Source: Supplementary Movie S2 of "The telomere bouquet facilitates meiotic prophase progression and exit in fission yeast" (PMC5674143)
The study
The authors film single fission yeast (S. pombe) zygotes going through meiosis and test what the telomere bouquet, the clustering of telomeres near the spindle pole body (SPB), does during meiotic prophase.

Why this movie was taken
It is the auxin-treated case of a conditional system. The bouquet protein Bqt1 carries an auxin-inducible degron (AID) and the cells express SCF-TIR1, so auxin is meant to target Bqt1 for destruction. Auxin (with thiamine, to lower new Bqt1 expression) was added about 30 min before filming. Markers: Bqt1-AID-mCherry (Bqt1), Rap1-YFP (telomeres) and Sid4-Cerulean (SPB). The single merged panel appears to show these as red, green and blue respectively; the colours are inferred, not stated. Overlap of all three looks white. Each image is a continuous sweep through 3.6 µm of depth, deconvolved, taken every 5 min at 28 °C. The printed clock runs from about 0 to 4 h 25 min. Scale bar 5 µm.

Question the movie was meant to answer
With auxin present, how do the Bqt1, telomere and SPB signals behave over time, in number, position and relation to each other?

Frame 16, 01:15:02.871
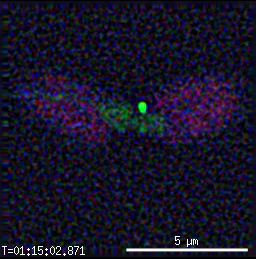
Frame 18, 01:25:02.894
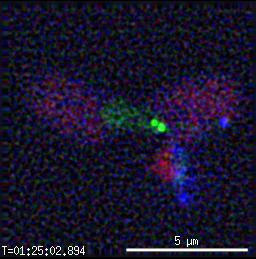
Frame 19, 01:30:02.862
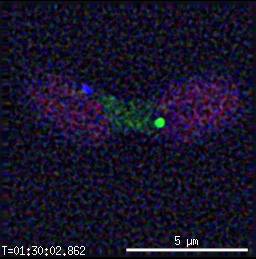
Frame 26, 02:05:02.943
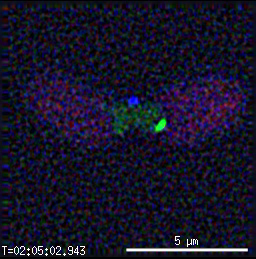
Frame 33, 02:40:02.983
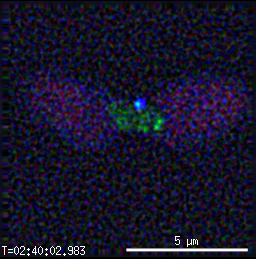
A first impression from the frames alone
A telomere cluster lasts over an hour, almost immobile, without SPB contact or evident Bqt1. Seen: from about 85 min the cluster stays at one edge of the nuclear haze, shifting little while the SPB makes crossings of several µm, and it breaks up only after about 2 h 25. Inference: something other than Bqt1 both bundles and pins it, possibly Bqt4 at the envelope, subtelomeric heterochromatin, recombination intermediates or synapsed ends. A bouquet may therefore contain two separable layers: clustering and SPB anchoring.

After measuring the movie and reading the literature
Telomere cluster outlives its link to SPB
In one yeast zygote that had lost a chromosome-tethering protein, the chromosome ends let go of the spindle pole body but stayed bunched for about 70 minutes, as the paper already notes, and moved no more or less than the nucleus they sat in.

What cannot be tested comes first. The claim that something other than Bqt1 bundles and pins the telomeres needs loss of Bqt4, heterochromatin or recombination, an envelope marker, and more cells. None is available. One test could be run, whether the cluster is stiller than its nucleus, and it came out against the claim.

The observation is sound, in one cell. Auxin removes Bqt1 after the chromosome ends have gathered beside the spindle pole body (SPB). From 75 to 145 min a Rap1 focus or close pair is present in 15 of 15 frames, 1.4 to 4.8 µm from the SPB. It is one unresolved spot in nine of these and a pair in six. It starts to fade and disperse at 150 min.

Two parts of the description need narrowing. First, stillness begins only at about 90 min; before that the cluster moved up to 0.93 µm in five minutes. Then it steps 0.10 µm on average, while the SPB steps 1.56 µm until about 120 min and then settles too. But the nuclear haze steps just as little, 0.12 µm. The cluster is lying in a nucleus that is no longer pulled, so no special pin is needed. Secondly, absence of Bqt1 is clear only from 95 min: the red excess is 1.8±2.7 against 2.1 in controls. In frames 16-19 a weak excess remains, 15.7±4.4 against 3.5, which could be residual Bqt1 or compression residue.

The best account is modest. Gathered ends that lose their link to the SPB stay neighbours, probably still on the envelope through Rap1-Bqt4, whose separate role is known, until meiotic entry. The cause is inferred, not seen. Against a general rule, the only other published cell with mid-prophase loss, Fig. S12b, shows several foci after release; that is one cluster in 1 of 2 cells. When Bqt1 is removed from the start, 28 of 29 cells lose clustering.

The source paper already states the result for this very cell: the Fig. 7b legend says the dissociated telomeres remained clustered and dispersed at 150 min, and the text says the SPB moved alone. Fig. 8 and the S12 caption add no count of persisting clusters. What remains new is a mobility measurement with an ordinary outcome. The useful next step would be to count, over the existing auxin cells, how many keep one cluster and for how long.

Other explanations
1) Residual Bqt1, or unmarked Bqt2, holds the ends. FOR: red excess 15.7±4.4 against 3.5 in frames 16-19. AGAINST: 1.8±2.7 against 2.1 in frames 20-30. Bqt2 untested. About 0.17.
2) A Bqt1-independent active bundling and pinning factor (the reader's view). FOR: persistence. AGAINST: movement equals the haze; telomeres are not gathered without Bqt1 from the start, 28 of 29 cells (Figs 4, S11); Fig. S12b. Synapsed ends: the paper notes there is no synaptonemal complex. The needed tests (Bqt4, heterochromatin or recombination loss) cannot be run here. About 0.13.
3) Rap1 aggregate without telomeric DNA: the focus descends from the bouquet and resolves into two and then several foci; no DNA marker tested. About 0.03.
4) Drift, splice or projection artefact: drift and repeats excluded; depth is projected, but the lateral gap is real. About 0.02.

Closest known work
PMC5674143 (opened) is nearest: same cell, same persistence to 150 min. Left as new: only the mobility numbers, and these match the nucleus.
PMC4660835 (opened): Rap1-Bqt4 envelope tether and Bqt1-2 SPB link are described as separate; loss of any component is said to stop clustering. It does not remove Bqt1 after clustering.
PMC5017736 (opened): bqt1Δ and rap1Δ nearly abolish telomere-SPB juxtaposition; LINC telocentrosomes and motors gather telomeres. Concerns establishment.
PMC2533704 (abstract only): in budding yeast without Csm4, telomeres tether to the envelope but do not cluster, so tethering and clustering are already seen as separate steps.
PMC6379675 (abstract only): Bqt4-Rap1 attachment to the envelope.

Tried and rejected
Special pinning (cluster steps equal haze steps). Bleaching alone. Drift and repeated frames. Repeats in S3-S5 (no telomere marker). My first scale took a frame border for the bar and was replaced. S1 'telomere' positions after frame 11 in a check are mostly scale-bar rim and are not used. My earlier wording that Bqt1 was undetectable from frame 16 is narrowed: a weak red excess remains in 16-19. Two papers tried by id were not in the open collection.

